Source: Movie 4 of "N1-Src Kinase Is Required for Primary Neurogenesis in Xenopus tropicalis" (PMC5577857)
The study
The authors inject frog embryos with antisense morpholino oligos designed to block splicing of the n1-src microexon, a neuronal variant of the C-Src tyrosine kinase, and examine nervous system development and behaviour.

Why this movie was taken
It belongs to the touch response assay, in which a stationary animal is lightly touched on its side with the tip of a pair of forceps. According to its caption, it shows Stage 41 (larval) embryos injected with a total of 10 ng of the splice acceptor plus splice donor morpholinos (AMO a+d); in the assay, injections were bilateral at the two-cell or four-cell stage. Companion movies show control-morpholino animals and Stage 28 embryos. Ordinary camera video, no fluorescent marker; single view with black bars at the sides. Described as real time; no clock, frame rate or scale bar is given. The file number matches this caption, but no label in the frames confirms the treatment, and it is unsure whether one or several animals are shown.

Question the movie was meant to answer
How do Stage 41 embryos injected with n1-src morpholinos behave when touched?

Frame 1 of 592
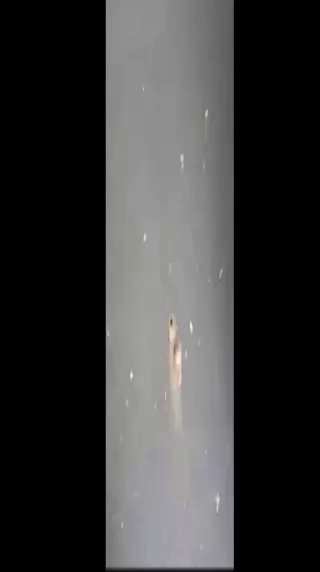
A single tadpole lies at rest, its touch-escape circuit idle as far as one frame can show. The pigmented eye marks the head, behind it sits the pale, probably yolk-rich belly, and the translucent tail, where most of the swimming muscle lies, trails away from the eye. No forceps are visible near the flank, so this looks like the baseline before a touch.

In normal Xenopus tadpoles, touching the trunk skin excites Rohon-Beard sensory neurons in the dorsal spinal cord. Their signal passes through sensory interneurons to hindbrain and spinal neurons that drive motor neurons. Reciprocal inhibition, carried by glycinergic commissural interneurons, makes left and right muscle blocks contract alternately, so that bends travel from head to tail and push the animal forward. By Stage 41, a healthy larva typically swims off when touched.

The assay asks whether this chain still works when splicing of the neuronal n1-src microexon is blocked, a treatment given here by the caption alone. A missing response could reflect faulty sensing, wiring or muscle, whereas vigorous but disordered movement would point to faulty patterning of motor output. Stillness now cannot separate these, because unstimulated tadpoles often rest. The vertically stretched picture also makes body proportions unreliable for judging malformation.

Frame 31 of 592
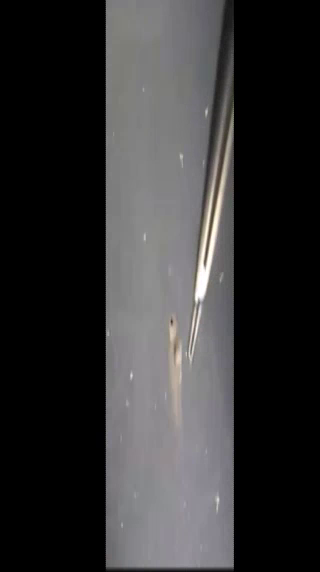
The tadpole stays at rest as the stimulus comes close, its swimming circuit still not engaged. The forceps come in from the head side until the tip lies beside the belly with a narrow gap remaining, and the trunk neither bends nor shifts. I cannot see clear contact, so this stillness is not yet a failed touch response.

In normal tadpoles, Rohon-Beard endings in the skin fire when the skin is deformed, so a tip that only hovers should leave that pathway largely silent. The approach could still provide weaker cues: water movement may stimulate the developing lateral line, and a passing shadow may excite the pineal eye, which is known to detect dimming in young Xenopus. Neither cue, if it reached the animal, triggered visible swimming. That says little about the morpholinos, because an unaffected larva might also ignore such cues. The steady posture also shows no spontaneous swimming just before the test.

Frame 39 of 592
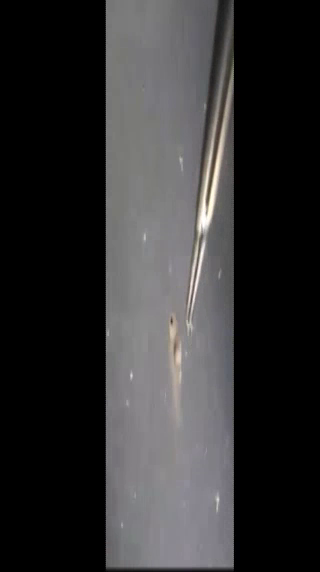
The tadpole stays at rest and its swimming circuit remains unengaged: eye, belly and tail hold their positions while the forceps tip draws back from beside the belly to beside the head. The tip stays close to the flank for the first part of this retreat, but I see no skin indentation or trunk displacement. Light contact cannot be fully excluded in a single view.

If the tip did brush the skin, the lack of even one body bend would be notable, because in normal tadpoles a touch on the trunk usually evokes a first bend within a fraction of a second. Without proven contact, the simpler reading is that the Rohon-Beard endings were never adequately deformed. This near pass therefore says nothing firm about sensing, wiring or muscle in the morpholino-treated animal. It does show that water stirred by the retreating tool triggered no visible swimming.

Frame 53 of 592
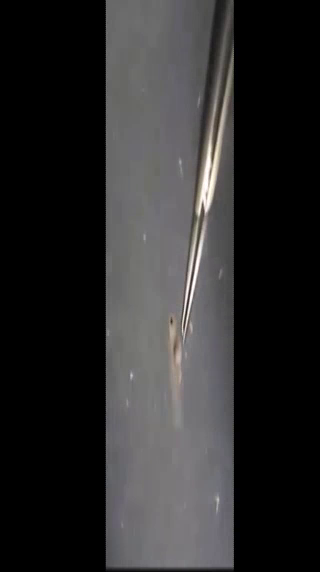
The tadpole is still at rest, but the touch pathway may now be receiving its first real stimulus. Over this interval the forceps tip returns from beside the head and closes on the flank, ending at or almost at the edge of the belly. The eye, belly and visible trunk hold their line throughout, with no bend away from the tool and no tail beat.

Contact, if there is any, comes only at the end, so the stillness before it is not a missed response. In normal Xenopus tadpoles near this stage, the delay from skin touch to first bend is roughly a tenth of a second, because the hindbrain neurons must build up excitation before motor neurons fire. With no clock here, that delay may not yet have passed. A light graze might also deform too little skin to recruit enough Rohon-Beard cells. Continued stillness under sustained contact would be more telling, though it would not by itself separate faulty sensing from faulty wiring or muscle.

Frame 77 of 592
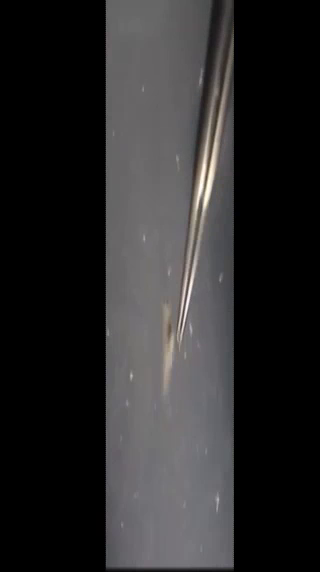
The tadpole finally moves, which makes this the first likely touch response. The forceps tip advances until it overlaps the belly flank and stays there for a dozen or so frames while the eye and trunk keep still. The animal then starts to move forward with the tip still in place, its tail end swings away from the tool, and by the end it has gained roughly a fifth of a body length and moved sideways, leaving a gap beside the tip. The eye is lost in blur, and the tail looks shorter, perhaps because it is bending or tilting out of view.

The forward motion begins before the tool withdraws, and the tip points tailward, so it cannot be dragging the animal headward. This favours the animal's own muscle contraction, although a sideways nudge could contribute. If it is active, at least some signal passes from skin through hindbrain and spinal cord to muscle in this animal, so complete loss of sensation or paralysis becomes unlikely. At a probable 30 frames per second, the pause after apparent contact exceeds the 63-160 ms measured from a skin pulse to the first bend in normal tadpoles [PMC6292811]. That may mean a slow response, or merely that the tip pressed effectively only late. Alternating swimming strokes are not resolved yet.

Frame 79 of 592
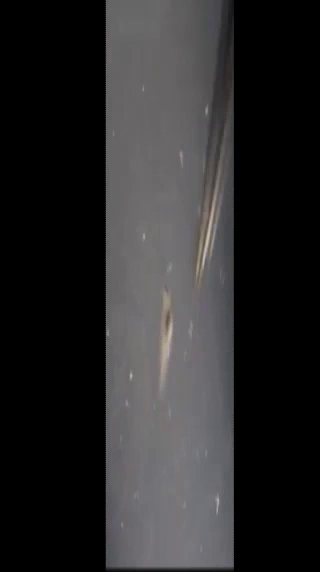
The tadpole carries on its movement after the tool has left, which favours its own motor output over a push. As the forceps tip backs away along the head side, the head end creeps a short way forward while the tail end barely shifts, so the visible body lengthens into a nearly straight taper. The animal is probably unbending, or tilting back into view, after a first contraction.

Nearby particles shift less than the head, which argues against simple water drag, although they may be resting on the dish. Water drawn along by the retreating tool, and passive recoil, remain possible.

In normal tadpoles, a touch that recruits the swimming circuit produces alternating bends travelling tailward, driving the animal clear. Here I see no alternating strokes and very little travel. That could mean a weak or poorly sustained output, but only two frame steps have passed, and blur could hide a fast beat.

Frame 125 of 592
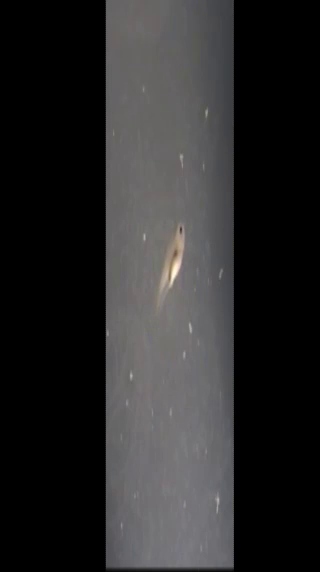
The tadpole completes a brief escape burst, then drifts slowly forward with no visible swimming. Soon after the forceps leave, it shoots ahead by a fraction of a body length. Eye, dark gut and pale belly come back into view in profile, probably because it has rolled onto its side. This supports active muscle output and updates my earlier impression of very little travel, though the strokes themselves are not resolved.

The later drift is far slower and tapers slightly while the trunk stays nearly straight, without alternating bends. In other work, multiciliated skin cells of Xenopus embryos and young tadpoles beat tailward and can glide the animal forward, so cilia may contribute; residual coasting or water movement could too.

The touch circuit therefore seems able to start movement, but not to sustain it here. Normal larvae often swim longer, so weak maintenance of hindbrain and spinal rhythm is possible, as is a weak touch or early stopping.

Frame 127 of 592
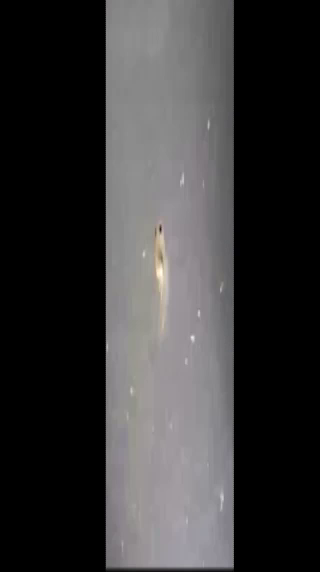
The tadpole barely moves up to the last frame of the drift, then appears in a new posture that is better read as the start of a second trial than as a movement. Brightness jumps and debris across the whole dish is displaced in one step, which points to a cut with unknown time lost. The similar debris pattern suggests the same dish and probably the same animal, though its identity is not proven.

Both eyes now show, with the tail nearly straight behind the belly, so the animal has turned from profile to an oblique view. It could have rolled by its own trunk muscles, been moved by water, or been repositioned by the experimenter. In other work, Xenopus tadpoles near this age often rest on their side, so neither posture alone implies a balance defect.

The cut also weakens my earlier suggestion of poor swimming maintenance, because any later activity in the first trial is missing.

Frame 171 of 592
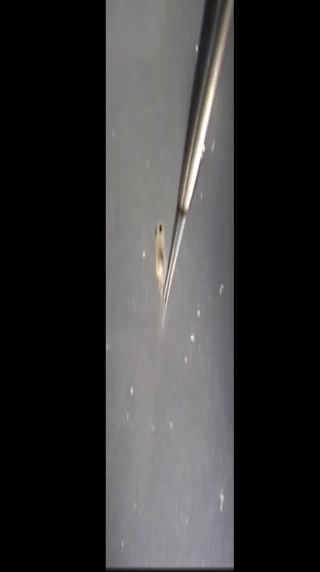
The tadpole stays at rest as a second stimulus arrives, with its touch pathway at most just beginning to be engaged. The forceps advance from the head side past the eye and belly, and by the end the tip overlaps the base of the tail. The eye and trunk hold their position with no clear bend or tail beat. This approach supports the earlier reading of a new trial.

The target now lies further back than the belly flank tested before. In normal tadpoles, Rohon-Beard endings cover both trunk and tail skin, so touch here should also reach the swimming circuit.

The tip is near or over the tail base only in the last part of the interval, and overlap in a single view could still leave it above the skin. With contact unproven and no frame rate, I cannot call this a delayed or absent response. As before, the moving tool nearby evokes no visible swimming.

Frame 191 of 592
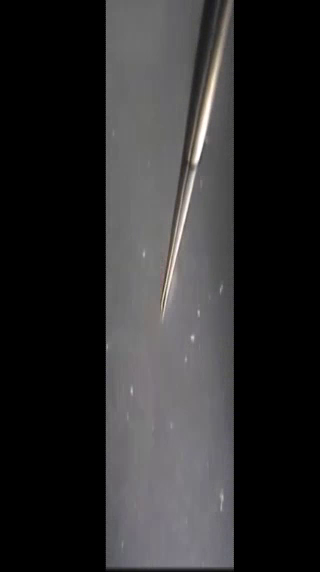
The tadpole now makes an abrupt escape movement, the fastest response so far. It rests with head, belly and tail base steady while the forceps tip stays over the tail base, then is gone from that spot within about three frames. Debris around it keeps its place, which argues against another cut or a strong water current. A faint tan smear beside the forceps shaft may be the animal in motion blur or partly hidden by the tool, so I cannot say whether it has left the field.

A departure this sudden requires strong trunk and tail contraction, so skin, hindbrain, spinal cord and muscle probably remain connected. In normal tadpoles a strong touch can trigger a large first bend before swimming. The bend, its side and any alternating strokes are unresolved here. The long wait probably reflects weak contact until late, though slow recruitment is possible. Vigorous starting makes general weakness less likely, but coordination and duration remain untested.

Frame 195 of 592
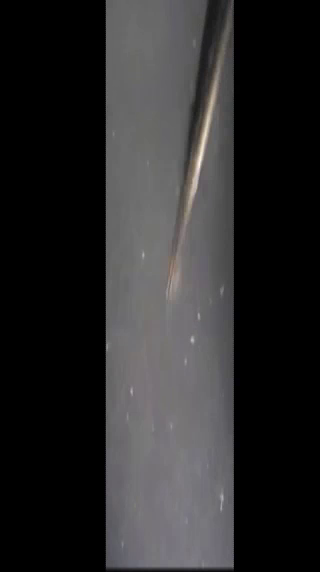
The tadpole has not fled the field. It has swung sideways past the forceps shaft, to the side the tool came from, and its fast movement seems to have paused there for a moment. A dark spot, probably an eye, and a pale, belly-like patch sharpen along that edge of the shaft, with the head still toward the tool's base. They hold nearly the same place for about three frames. Two of those frames are almost identical and may be duplicates, so the rest could be briefer than it looks.

The tip did not move while the body crossed, so a sweep of the tool is an unlikely cause and trunk contraction is the better one. The travel is mostly sideways, which the lengthwise-stretched picture makes look smaller than it is, and almost none of it is headward. A strong contraction with little swimming thrust would fit, as would a pause caused by the forceps blocking its path.

As the forceps then draw back toward their base, the sharp eye and belly vanish, leaving only tan smears near the tip and along the shaft. The tadpole may be contracting again, being dragged, or leaving a compression trace. No alternating bends are resolved, so left-right coordination remains untested.

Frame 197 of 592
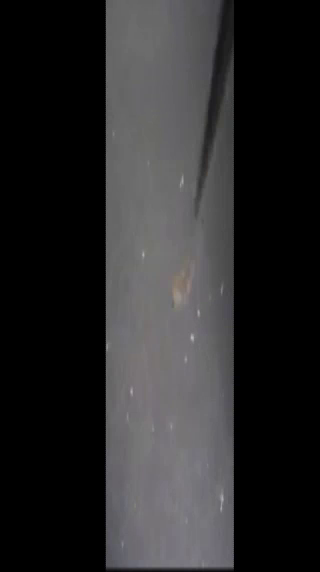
The tadpole is still where the forceps were, in a compact, hooked posture that probably reflects a strong trunk bend. As the tool pulls back and clears it, a tan patch with a dark spot at one end emerges, then a second, fainter limb appears, leaving a V-like outline. The body stays put while the tip retreats, so the earlier possibilities of dragging or a compression trace now look less likely.

If the dark spot is an eye, the head now points away from the tool, whereas it lay on the tool side before the touch, so the animal may have turned around. In normal tadpoles, one-sided trunk contraction, with the other side inhibited through commissural interneurons, produces such a bend. Repeated bending without forward thrust would suggest poorly patterned output, but two frame steps cannot show repetition. Blur, foreshortening or rolling in water stirred by the tool, where nearby specks shift, could also produce this outline.

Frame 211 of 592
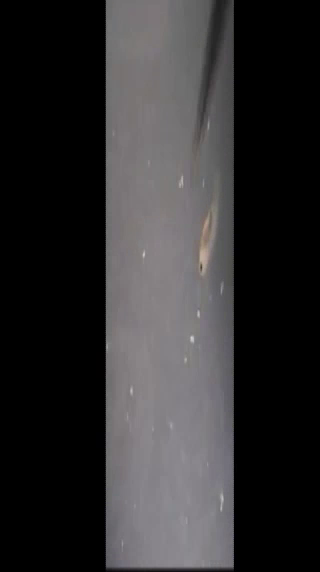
The tadpole comes out of its bend and ends up nearly straight and quiet, having turned around with little net travel. The blurred, hooked body first narrows into a single line, then the eye, belly and translucent tail sharpen. The eye lies at the end away from the forceps, which confirms the suspected reversal from the pre-touch orientation. Strong one-sided trunk contraction is the likely cause of the turn, although the tool may have helped rotate the animal.

While straightening, the body shifts a short way sideways and tail-first toward the retreating tool, then slows almost to a stop. Backward movement is not what head-to-tail swimming waves normally produce, so this is probably recoil or water drawn along by the forceps. Normal larvae usually follow the first bend with alternating strokes that carry them clear. Here motor output seems to fade after the turn, so weak recruitment or maintenance of swimming rhythm is possible, but fast strokes may have been lost in blur and restarting remains possible.

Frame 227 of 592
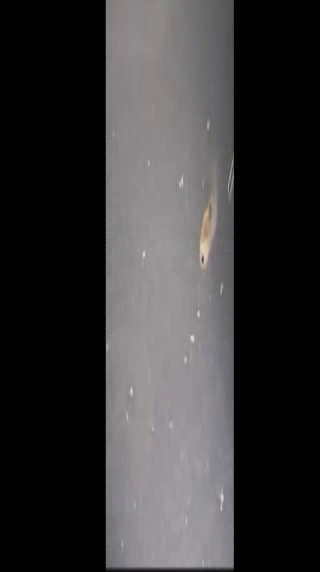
The tadpole stays quiet after its turn, and its swimming circuit does not visibly restart. As the forceps withdraw, the straight body slides tail-first by only a small part of its length, slowing almost to a stop by the end, with no bend or tail beat. A smooth, fading backward slide fits passive drift in water set moving by the turn or the tool, as suggested before. The fixed debris rules out camera movement, but may simply be resting on the dish.

The stillness now outlasts the turn by many frames, strengthening the view that this touch evoked a brief contraction without sustained swimming. In normal tadpoles, recurrent excitation among hindbrain neurons keeps swimming going after touch input ends, so weak maintenance is possible. Early stopping or a weak touch remains equally open.

Thin bright streaks now appear level with the tail, well to one side; they are probably the forceps returning, but nothing is touching the skin yet.

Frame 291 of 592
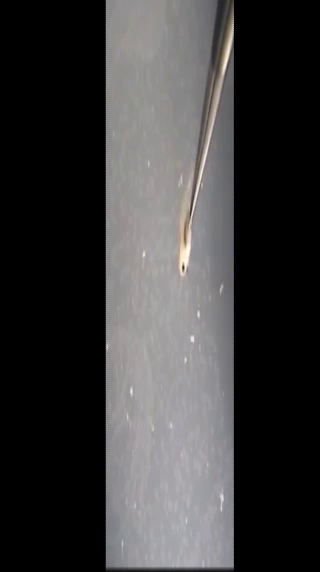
The tadpole does not visibly swim under its next close approach, even though the touch pathway is now probably stimulated. It gives way slightly as the forceps settle beside the belly, then rolls about its long axis within two frames, so that the second eye comes into view and the gut turns away. The tip presses sideways into the flank at that moment, so a push explains the roll best, although a small twitch cannot be excluded. After a brief retreat the tip returns to overlap the rear belly and stays there for more than twenty frames, with the flank outline notched around it, which favours real contact over hovering. The trunk stays nearly straight through this second contact, without a clear bend or tail beat.

At ordinary video rates, this contact would outlast the roughly tenth-of-a-second normal delay, making this the strongest candidate yet for a missed or delayed response. Rohon-Beard neurons adapt rapidly, so slow pressure may excite them poorly. In normal tadpoles, recent swimming also leaves motor circuits less excitable through sodium-pump activity [PMC9616794], although the preceding burst was brief. The earlier turn makes complete sensory loss or paralysis unlikely.

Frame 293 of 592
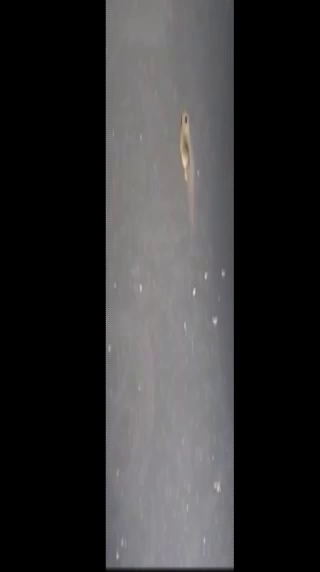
The tadpole does not swim here. The recording most likely cuts to a third trial, since within one frame the forceps vanish, the debris takes up a new arrangement and the animal appears elsewhere with its head reversed. This is no escape turn, so it adds no evidence of motor output. The cut also weakens my previous note: filming stops with the tip still on the belly, so a late response may simply be missing, and that contact cannot be scored as a failure. Whether this is the same animal is unproven.

The tadpole now rests almost straight and unchanged for two frames, with no tool near it and its swimming circuit apparently idle. One eye shows clearly, with a dark sliver of probably the other at the opposite edge of the head, so the body is partly rolled. The belly has a shaded middle, pale rear and a thin strand, probably the hind gut leading to the anus, beside the faint tail. The tail muscle looks continuous, but this view cannot test its innervation.

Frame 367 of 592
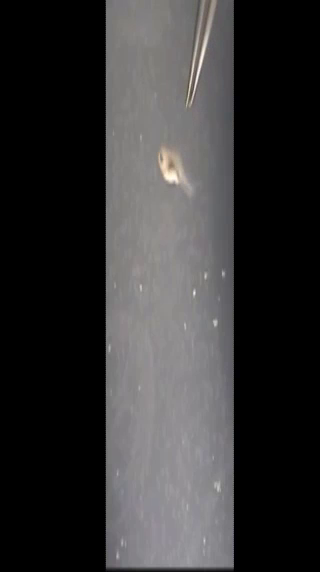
The tadpole answers the third trial's touch with a sharp fold, then folds again without being touched, and travels little. It lies still as the forceps settle on the flank, and even as the tip pushes further back and darkens the belly edge, which suggests contact. Then, with the tip still there, the head doubles back toward the tail within two frames. One frame later, as the tool lifts off, the body has opened with the head swung away from the touched side and the bright belly rolled into view. A push could hardly fold the body like this, so trunk contraction is the likely cause, although the side of the fold is unclear because the animal rolls.

The apparent body shortening after the turn is probably mostly the stretched picture acting on a rotated animal, so the real turn is likely larger than it looks. The same effect may explain the short tail I noted in the first trial.

The body then keeps nearly still for about twenty frames, until the head doubles over once more, showing both eyes, and opens again within about five frames. The forceps are held ahead of the animal and do not touch it. In normal tadpoles, excitation of hindbrain neurons can outlast a brief skin stimulus by nearly a second [PMC6292811], so this may be a late part of the same response, or self-generated activity. By the end the head has begun to turn again. Motor output clearly recurs here, but it produces bending rather than swimming thrust.

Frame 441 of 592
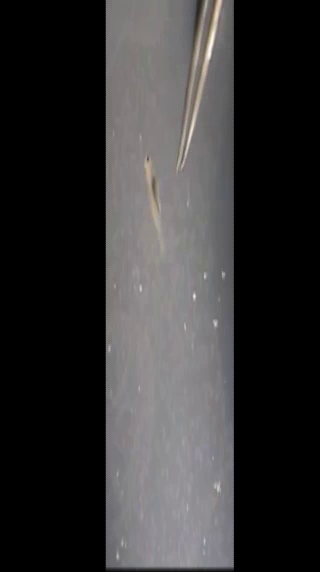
The tadpole folds again and again, with and without contact, but gains almost no distance. First, with the forceps clear of the body, it curls until both eyes show beside the belly and opens within a few frames. The forceps then settle on the flank behind the head, and it rolls until both eyes show without yet bending. Next the head folds sharply away from the touched side toward the tail, which stays fairly straight; it opens, and folds the same way a second time after the tool has left the skin. After a short straight pause it bends to the opposite side, into a C that includes the tail, before straightening into profile close to its old heading.

This is the clearest evidence so far of active contraction, because a push could hardly fold the body and restore it, still less repeat the fold after leaving. Bending away from the touch is the usual first response in normal tadpoles, so sensory drive probably reaches opposite-side motor neurons here, and the later C shows that muscle on the touched side works too.

The folds pass through half-open postures and each lasts about five frames, near 0.2 s at a probable 30 frames per second. Normal Xenopus laevis tadpoles near this stage swim at about 21 cycles per second, so a whole left-right cycle takes about 0.05 s [PMC6303192]. These bends are therefore slow, and two in a row on one side break regular alternation, which fits poorly patterned motor output better than weakness.

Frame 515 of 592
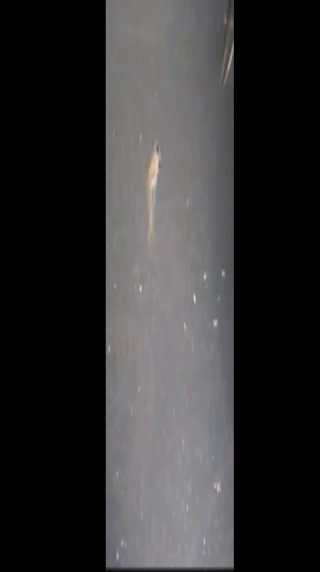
The tadpole repeats its touch-evoked fold, and this time alternates sides before stopping almost where it began. It first lies quiet, without swimming, while the forceps are away and as they return. The tip rests on the flank behind the head for a dozen or so frames, then the body folds into a tight C, head turned away from the touched side and back toward the tail. It straightens, folds into a C toward the touched side, bends more mildly away again, and ends straight, only slightly forward, its heading tilted a little toward the touched side.

The tail joins both folds, so contraction is not confined to the front trunk. Sensing, crossed excitation of motor neurons and muscle strength on both sides therefore seem adequate, and left-right alternation exists in outline. The three bends take about fifteen frames, far slower than the 10-25 cycles per second of normal tadpole swimming [PMC5669369].

Large, slow, alternating flexions resemble struggling, which normal tadpoles make while grasped. Struggling usually lasts only as long as the stimulation and then gives way to swimming [PMC5669369], whereas here the bends go on after the tool has left and no swimming follows. A circuit caught in the wrong mode, or an immature one, are both guesses that fit.

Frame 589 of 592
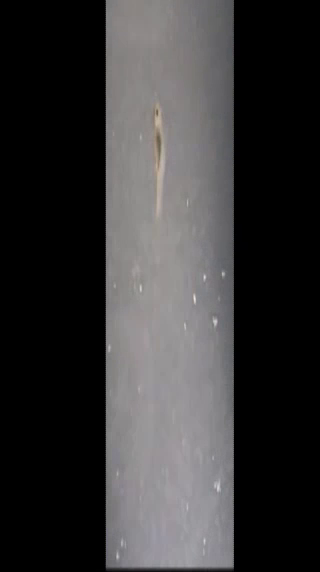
The tadpole now thrashes from side to side without being touched, yet ends less than half a body length ahead. About nine bends follow one another, four toward the formerly touched side and five away from it, several tight enough to bring the head back beside the tail. They alternate sides until the last two, which both go away from the formerly touched side. Short straight pauses separate some of the later bends, and the body finally lies straight in profile for the last ten or so frames.

The forceps approach once but stay clear of the body throughout, so the spinal and hindbrain circuit keeps generating this activity itself. Muscle on each side contracts strongly, and the sides mostly take turns, so reciprocal control is not lost altogether.

The folds away from the old touch recur every 8-17 frames, about 2-4 per second at a probable 30 frames per second, against 10-25 cycles per second in normal tadpole swimming [PMC5669369]. Half-folded stages between the extremes, and folds held for several frames, make it unlikely that faster strokes are merely being undersampled. Head and tail close up together in large bends instead of passing a wave tailward, which would explain why so much contraction yields so little thrust. The pattern resembles coiling, or the slow, strong struggling evoked by sustained gripping although nothing grips it now. It favours poorly patterned motor output over weakness or early fatigue, but without controls in this movie the morpholinos cannot be held responsible.

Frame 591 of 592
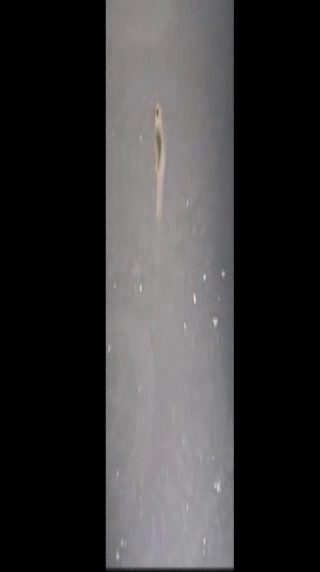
The tadpole ends the recording straight and quiet, with no further bend or tail beat after the last fold. Over these two frame steps the eye, dark gut and tail hold their places in profile. The faint differences along the tail are too small to count as muscle contraction.

Two steps are too short to show that motor output has ended, and filming stops before any restart could be seen. The pause matches the quiet spells earlier in the movie. In the last recording this animal bent strongly after touch, went on bending from side to side, and then settled, having gained little distance. Across the trials, the touch pathway and the muscles on both sides evidently work, whereas sustained propulsive swimming is never clearly resolved. Poorly patterned spinal and hindbrain output is my favoured guess, because the long bouts of slow bending show that activity itself can be maintained. The cuts between trials and the absence of control animals here prevent a firm link to n1-src.

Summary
In normal Xenopus tadpoles, skin touch excites Rohon-Beard neurons, whose signal reaches hindbrain and spinal circuits. These drive a first bend, usually away from the touch, then fast alternating left-right swimming strokes. Times here are frame numbers, because the movie shows no clock; regularly repeated frames suggest about 30 frames per second.

The tadpole rests as forceps approach (frames 1-53), then makes a short forward burst that begins with the tip still on its flank (about 72-87) and drifts (87-125). After a cut at 127, touch at the tail base evokes an abrupt sideways swing and a head reversal (190-197), and the animal then lies nearly straight and quiet. Renewed contact by 291 brings no clear bend. After another cut, at 292, touch evokes a fold (334-335), followed by folds without contact (359-363, 369-371). The next touch evokes two folds away from the touched side and one to the opposite side (409-435). The last touch starts a bout of slow, large bends, mostly alternating sides, that outlasts the contact (499-578), before the animal lies straight.

Touch therefore reaches working muscle on both sides, and the two sides can alternate, but propulsive swimming is never resolved beyond the first burst. One animal is visible at a time; whether it is the same one across cuts is unproven.

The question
The Stage 41 animal, morpholino-treated according to the caption, does respond to touch, but mostly by folding and thrashing in place. In the final bout it makes about nine large bends between 515 and 578, yet moves forward less than half a body length. In the companion control-morpholino movie at the same stage, one touched animal leaves the view head first within a few frames, and the same or another one swims about three body lengths in roughly 20 frames. The bends here recur about 2-4 times per second if the frame rate is right, against 10-25 cycles per second in normal tadpole swimming [PMC5669369]. Loss of sensation, paralysis and general weakness are therefore unlikely, and poorly patterned motor output is my best guess. The contact near 291 may be a missed response, but the cut prevents scoring it. Touch strength varies, few animals are shown and there is no rescue here, so these movies are compatible with an effect of the n1-src morpholinos but cannot prove it.

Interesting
1. The animal repeatedly folds into tight bends on both sides (409-435, 499-513, 519-578). This resembles coiling in younger embryos, or struggling, which normally lasts only while a tadpole is held [PMC5669369]; here it continues after the tool has left. The circuit may be immature or in the wrong mode. I am confident of the folds, unsure of the cause. High-speed video and paired left-right motor nerve recordings, with controls and splice-resistant n1-src rescue, would test this.

2. Some folds come without any touch (359-363, 369-371). Hindbrain excitation can outlast a skin stimulus by nearly a second in normal tadpoles [PMC6292811], so these may be late parts of the response, or self-generated. I am confident that the tool is clear of the body, unsure of the source. Long recordings of untouched animals, and of hindbrain neurons after single pokes, would separate these.

3. Responsiveness seems to vary: contact near 291 evokes no clear bend, whereas other touches do. Sensory adaptation or reduced excitability after activity could contribute, but weak contact is as likely, so my confidence is low. Calibrated pokes at set intervals, with and without sodium-pump block, would test it.

